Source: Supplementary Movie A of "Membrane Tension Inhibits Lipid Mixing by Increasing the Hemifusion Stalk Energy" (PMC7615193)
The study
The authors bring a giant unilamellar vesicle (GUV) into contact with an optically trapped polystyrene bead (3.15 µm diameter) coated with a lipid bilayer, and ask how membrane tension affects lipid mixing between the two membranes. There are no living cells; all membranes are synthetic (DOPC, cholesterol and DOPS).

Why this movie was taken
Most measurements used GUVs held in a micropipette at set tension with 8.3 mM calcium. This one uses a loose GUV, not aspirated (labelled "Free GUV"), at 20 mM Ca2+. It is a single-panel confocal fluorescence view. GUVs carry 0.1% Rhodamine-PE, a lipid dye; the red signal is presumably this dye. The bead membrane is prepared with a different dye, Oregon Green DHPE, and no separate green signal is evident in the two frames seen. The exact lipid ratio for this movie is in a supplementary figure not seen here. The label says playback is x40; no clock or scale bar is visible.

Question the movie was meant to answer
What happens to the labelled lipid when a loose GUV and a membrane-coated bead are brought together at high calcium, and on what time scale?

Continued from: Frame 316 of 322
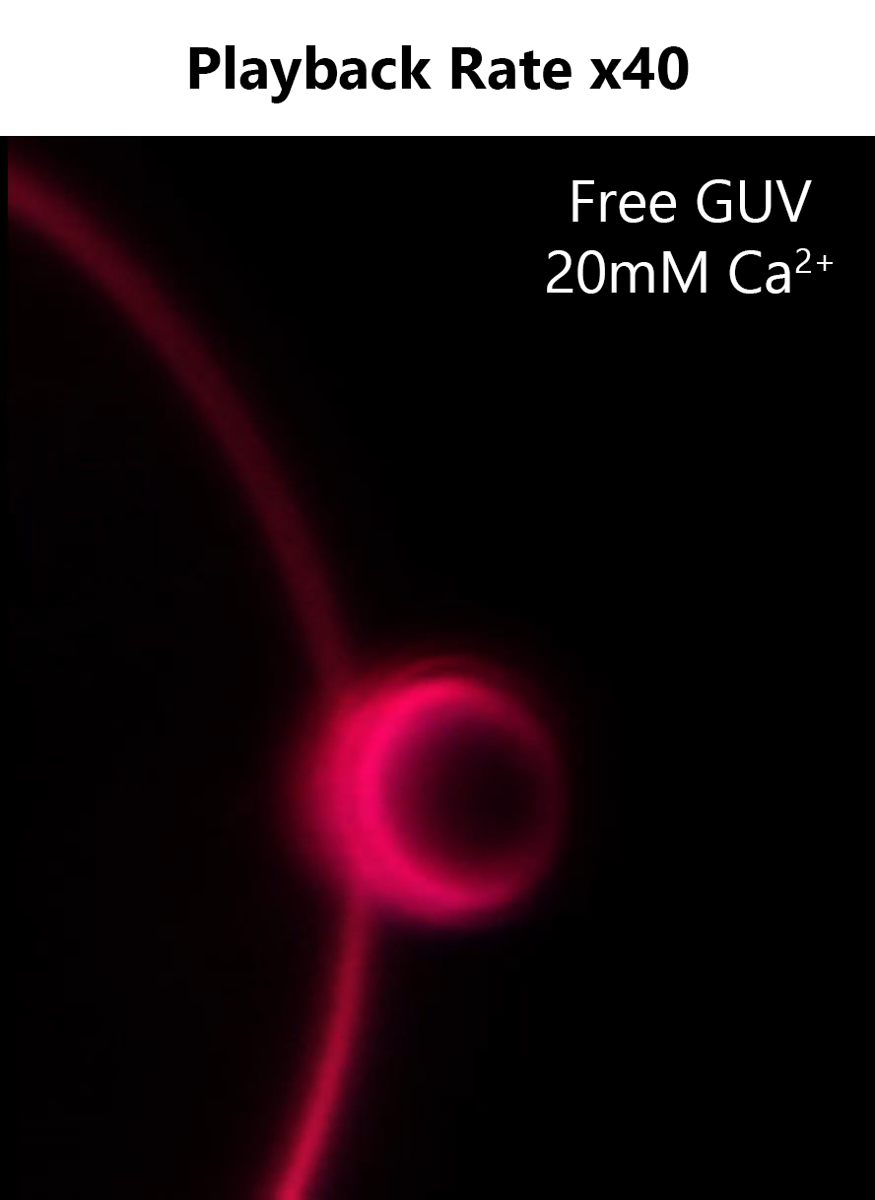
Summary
Calcium binds phosphatidylserine on two facing synthetic bilayers, weakens their electrostatic and hydration repulsion, and can let them adhere and join without proteins. No clock is shown; real times below assume 30 frames/s playback at x40, about 1.3 s per frame, and would halve at 60 frames/s. Each image is held for seven frames, so events are sampled only about every 9 s.

The loose vesicle and bead began apart (frame 1) and touched by frame 8 (~10 s). Rhodamine-PE rose at the contact in the next two images and had doubled by frame 22 (~30 s). It followed the bead's curvature by frame 71 (~95 s), upper arm first, and then both arms advanced together. Spreading was quickest up to about frame 155, slowed, paused between about frames 232 and 274, and resumed to the end. Two-thirds of the way from contact to far pole, signal relative to the contact was about 7% at frame 71, 14% at 113, 25% at 155, 31% at 197, 38% at 232 to 274 and 53% at 316 (~7 min). The vesicle neither ruptured nor engulfed the bead, which sat no deeper in its contour at the end. A mobile labelled body, probably enclosed, came and went in its lumen.

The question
After contact at 20 mM Ca2+, vesicle lipid accumulates at the junction and then spreads along the bead's surface toward a closed but graded ring. Lipid mixing is the best explanation, with a thin wrapping layer near the contact not excluded.

There are two time scales. The authors' τ of about 5 s most likely is the lipid-mixing delay after contact; the movie's coarse sampling is compatible with it but cannot measure it. Spreading over the bead takes minutes. In the companion movie, vesicles at 0.026 and 0.068 mN/m carry τ of 48 and 93 s, and the bead signal stays flat in contact until about that mark, so contact alone does not label the bead. That ordering fits faster mixing here, but if those vesicles were at the standard 8.3 mM calcium, tension and calcium both differ and neither effect is isolated. Hemifusion cannot be told from full fusion; in other PS vesicles calcium often gives lipid mixing without a pore, and cholesterol-rich membranes resist full fusion [PMC13507246].

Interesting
1. Lipid advances only some 2.5 µm over the bead in about 6 min, although free bilayer lipid should even out within seconds. A narrow connection alone would leave the bead evenly dim, so the gradient points to slow lipid on the bead, from calcium, support drag or defects, with refraction perhaps exaggerating it. On other PC/PS-coated polystyrene beads a lipid dye recovered after bleaching [PMC4598560], so immobility cannot be assumed. I am confident of the slow spread, less of its cause. Photobleaching recovery on the bead, with and without calcium, and imaging Oregon Green DHPE entering the vesicle would test this.

2. A faint second arc lies just outside the bead's upper arm from about frame 64 to the end. Once resolved, it stays near 0.4 of the arm's brightness, as a refracted image of the arm would; vesicle membrane beside the bead is less likely but possible. A refractive-index-matched bead, z-stacks, or a vesicle held at higher tension would distinguish them.

3. After about frame 250 the contact rises from roughly equal to the nearby vesicle membrane to about 1.5 times as bright, and the bead's arms rise with it. The vesicle contour looks dimmer because the display appears scaled to the brightest object, now the contact. Local lipid build-up or the bead drifting into focus could cause the rise. Confidence in the cause is low. Raw z-stacks, compared with an untouched vesicle under identical illumination, would test it.

